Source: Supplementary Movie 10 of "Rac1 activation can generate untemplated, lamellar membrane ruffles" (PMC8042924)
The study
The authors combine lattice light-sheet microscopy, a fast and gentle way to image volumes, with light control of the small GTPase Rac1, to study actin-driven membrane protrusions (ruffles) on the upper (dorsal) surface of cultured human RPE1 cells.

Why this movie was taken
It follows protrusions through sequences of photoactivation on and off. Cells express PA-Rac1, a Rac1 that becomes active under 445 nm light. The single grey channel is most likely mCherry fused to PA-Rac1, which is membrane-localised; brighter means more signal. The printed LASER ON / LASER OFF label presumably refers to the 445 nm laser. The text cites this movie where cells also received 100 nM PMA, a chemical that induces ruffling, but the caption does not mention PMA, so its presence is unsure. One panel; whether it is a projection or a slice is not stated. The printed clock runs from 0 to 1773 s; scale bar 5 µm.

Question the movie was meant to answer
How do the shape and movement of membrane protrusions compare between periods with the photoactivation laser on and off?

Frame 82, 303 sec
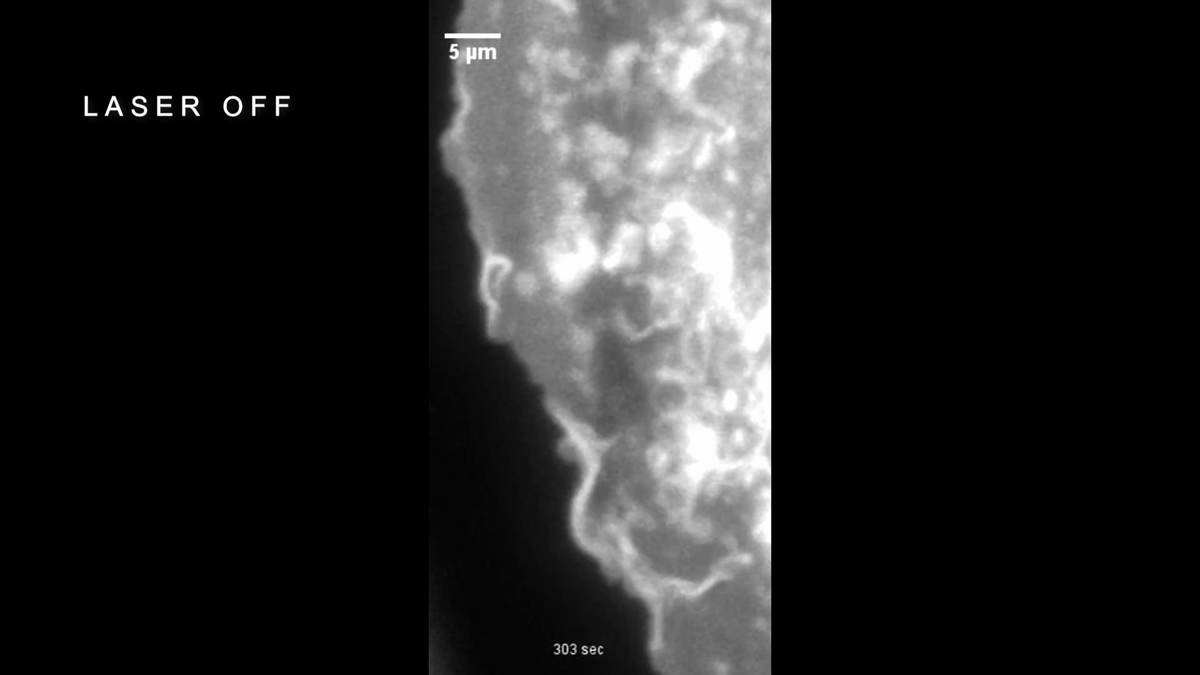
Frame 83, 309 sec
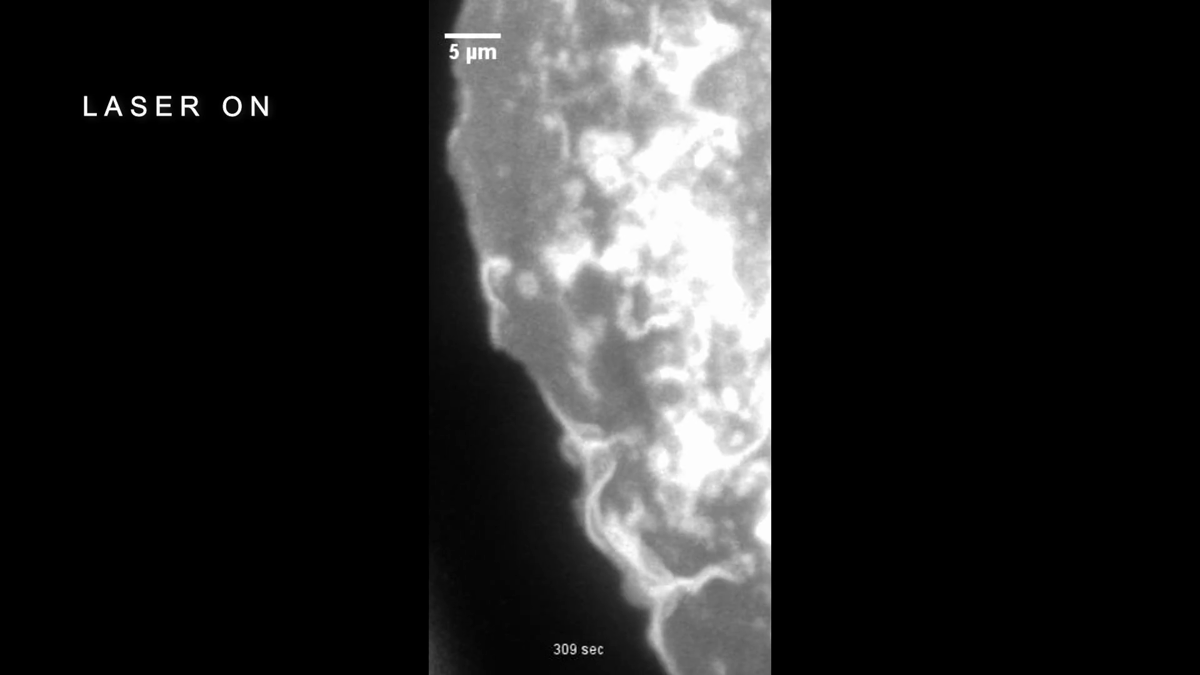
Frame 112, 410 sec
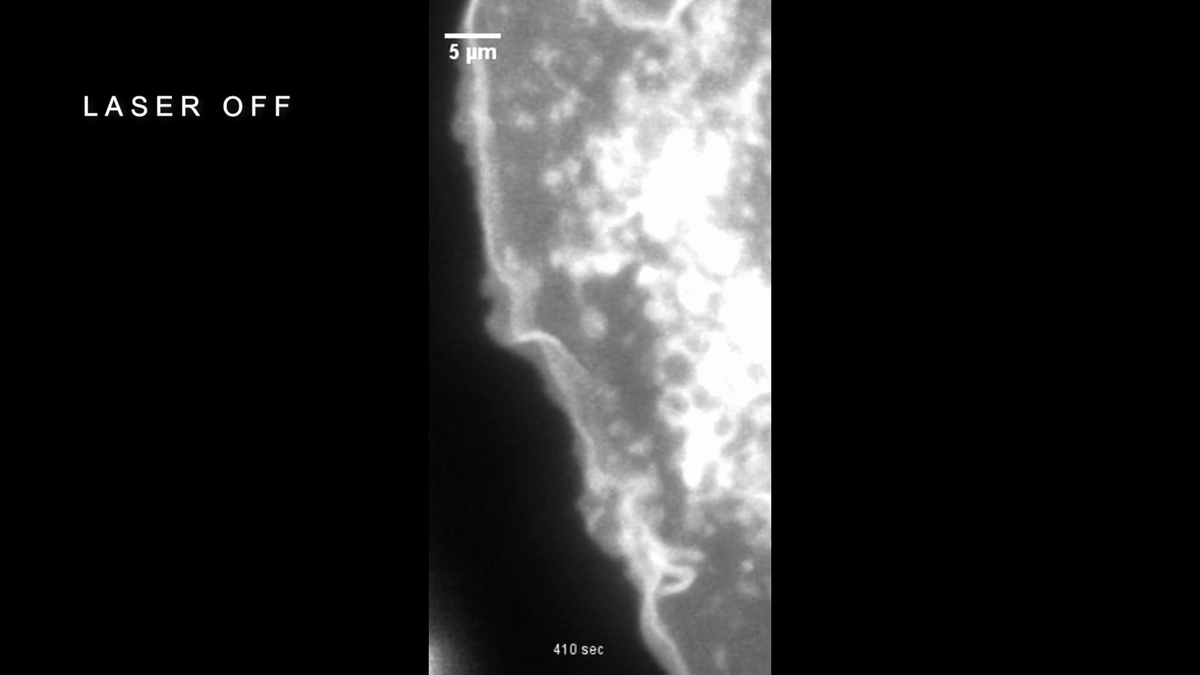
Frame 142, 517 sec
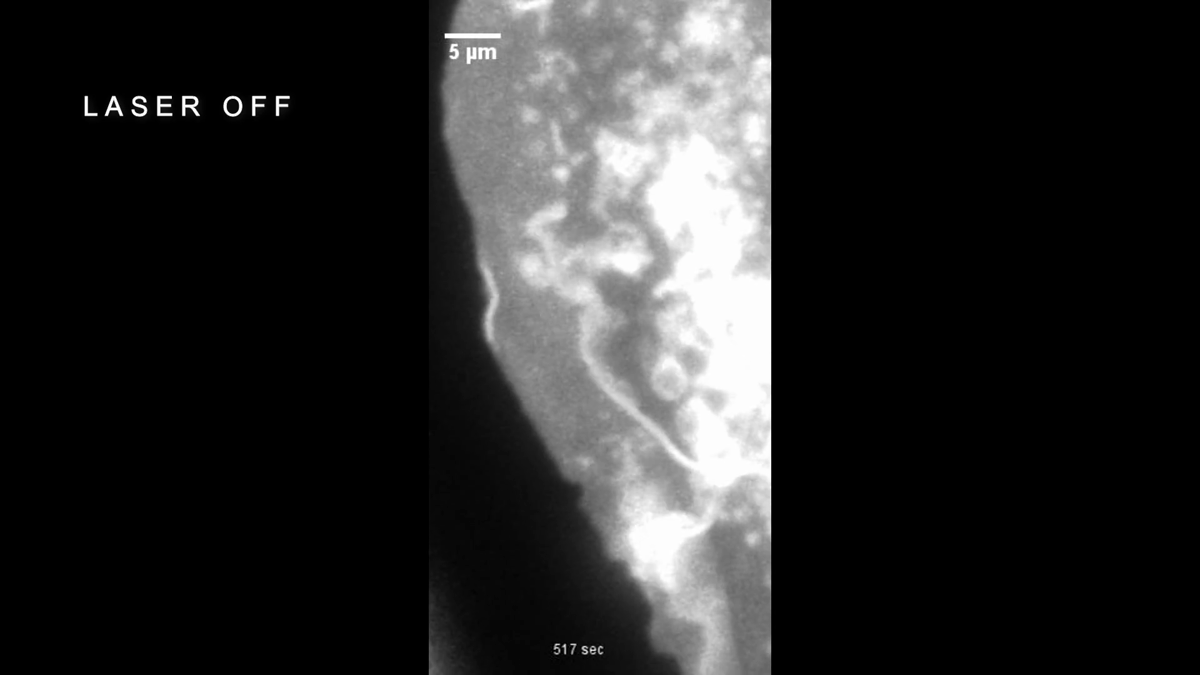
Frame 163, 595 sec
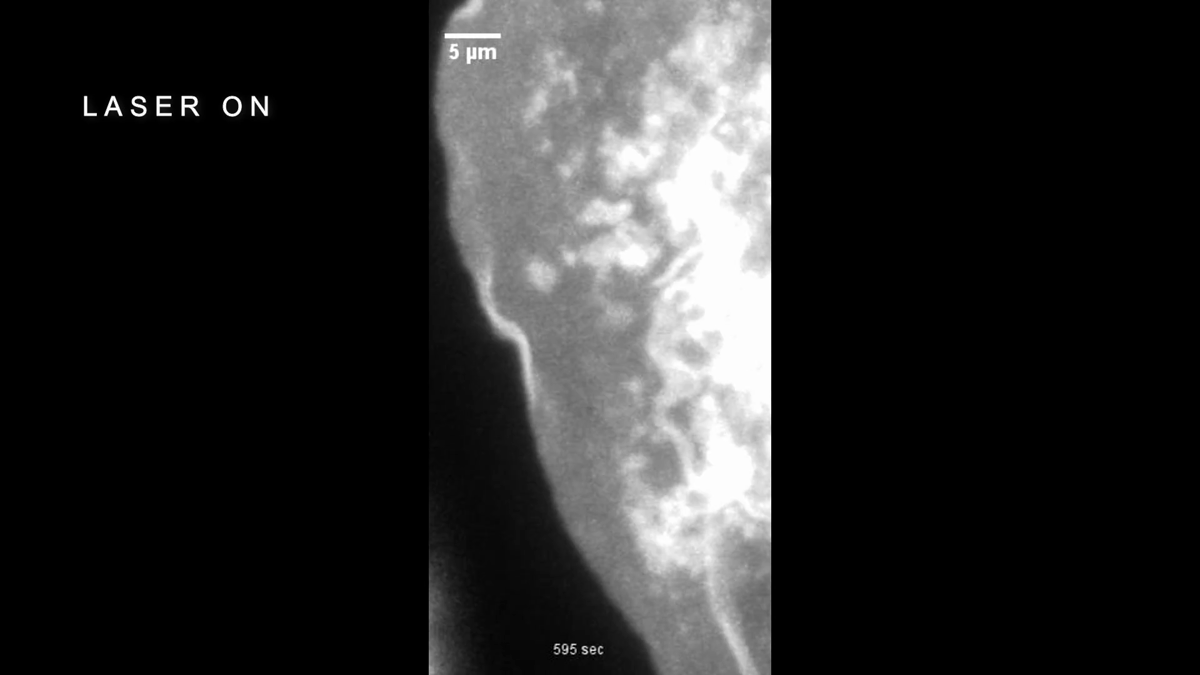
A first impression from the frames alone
The 'stationary' body drifts steadily inward for about 25 minutes, several times slower than the ruffles. Seen: the body lies roughly 3-4 µm behind the free edge at 303 s and about 11 µm behind it at 1773 s, while the edge beside it shifts only about 1 µm. My contact-sheet estimate is about 10 µm in 1470 s, or roughly 0.4 µm/min, with no obvious jump at the light switches. The upper rounded patch drifts the same way at a similar pace after about 1219 s. Ruffles in this cell moved at 2-4 µm/min. Established: migrating cells often have fast lamellipodial flow and slower lamellar flow. Inference: dorsal ruffles ride a fast system, while the body reports a slow one that is largely insensitive to PA-Rac1 state. This revises the notes, which called the body stationary until 1314 s.

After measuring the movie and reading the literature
Spots behind the cell edge creep slowly inward
In one cell, a bright patch behind the nearly still edge creeps about 10 µm inward over 25 minutes together with almost all neighbouring spots, so the movement is real but may belong to the whole cell interior, or partly to drift, and not to a special flow.

The test that matters most came out weak. A separate slow lamellar flow should show speeds that differ with depth, unlike a rigid shift of the cell or stage. The difference between the zone 6-14 µm behind the edge and the deeper interior is distinguishable from zero in only one of four windows. No fixed landmark, actin label or second cell is available. The reader's own refutation, equal motion of all interior features, is therefore neither met nor excluded.

What is seen is firm for one body in one cell. The patch behind the middle of the margin moves about 10.4 µm inward between 303 and 1773 s, 0.48 µm/min on average, while the edge beside it retreats about 1.3 µm. Tracking that was given only a starting point moves the same way at 0.28-0.56 µm/min. The body leaves a single kymograph streak and reappears on the same line after both of two ruffle crossings, although it could not be followed during them. It is thus not stationary, as the earlier notes had it, and not perfectly steady either: speed by period varies from about 0 to 0.77 µm/min with one method, less with the other.

It is not special. All three candidate patches near the upper margin move inward at 0.17-0.38 µm/min, and 340 of 347 interior tracks do so. Ruffle ridges average 0.9-1.6 µm/min in three traces, roughly two to three times the body, less than the reader's figure.

The simplest biological reading is ordinary rearward movement of the lamella, whose published speeds in spreading cells span 0.05-2.5 µm/min. Movement of the whole cell body behind a held margin is nearly as good, and stage drift masked by edge advance remains possible; a neighbouring cell entering in the drift direction speaks for it. Actin as carrier is untested. Insensitivity to PA-Rac1 is also untested in any strong sense: one of two usable light-on periods was slow and the other fast.

Movie 8 appears to be the same cell from another angle and shows similar streaks, so it is not a replicate; no movie opened is. The paper reports ruffle lift-off, collapse and macropinosomes but not this drift (Figs 2-4). The result is a correct correction to 'stationary', of modest interest. Fixed beads, actin speckles and more cells would decide between flow and drift.

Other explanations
1. Whole cell-body translation with a margin that holds its place or re-extends: about 30%. For: direction shared by 340 of 347 tracks, no significant depth gradient in 3 of 4 windows. Against: gradient in one window; three upper patches differ about twofold in speed (0.17-0.38). Not excluded.
2. Stage or sample drift hidden by edge advance, wholly or in part: about 18%. For: same evidence; a neighbouring cell enters from the left, in the drift direction, after about 815 s; no fixed landmark. Against: the edge would have to advance at nearly the drift speed for 25 minutes; one-window gradient.
3. Microtubule/dynein transport of a macropinosome: about 5%. For: Rab10 tubules after PA-Rac1 switching move centripetally on microtubules. Against: slow and shared by nearly all features.
4. Different bodies replacing one another: about 2%. For: hidden twice, shape changes. Against: same kymograph line after 2 of 2 crossings.

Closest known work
PMC2535565 (opened, passages): nearest. Fast lamellipodial (0.5-7 µm/min) and slower lamellum (0.05-2.5 µm/min) flow from phase-contrast features and labelled actin. Same: slow rearward movement of visible features behind the edge. Differs: actin and adhesions imaged, no PA-Rac1 or dorsal ruffles. Left as new: only that, in one PA-Rac1 cell, dorsal ruffles pass over slowly moving bodies.
PMC8203412 (opened, passages): PA-Rac1 light switching in macrophages; Rab10 tubules move centripetally on microtubules. Different structure and mechanism.
PMC4029798 (opened, passages): PA-Rac1 lamellipodial extension and ruffling; no interior drift in the passages read.
PMC8590015 (opened; only an abstract passage returned): macropinosomes pass through cortical actin toward the cell centre.
PMC8355319 (not opened, abstract only): lattice light-sheet imaging of macropinosome formation.

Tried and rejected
Body replacement: unlikely after the kymograph. A depth gradient as proof against rigid motion: seemed present in four windows from medians, but with confidence intervals it holds in only 1 of 4, so I withdrew it as a general argument. The near-zero speed at 1-6 µm is not used, since that band includes the edge. Short-lag patch vectors were nearly uniform beyond 7 µm. A light-switch effect: no consistent sign. The neighbouring cell was too irregular to be a fixed landmark. A check ran out of memory and a check returned nothing; reduced versions are checks.

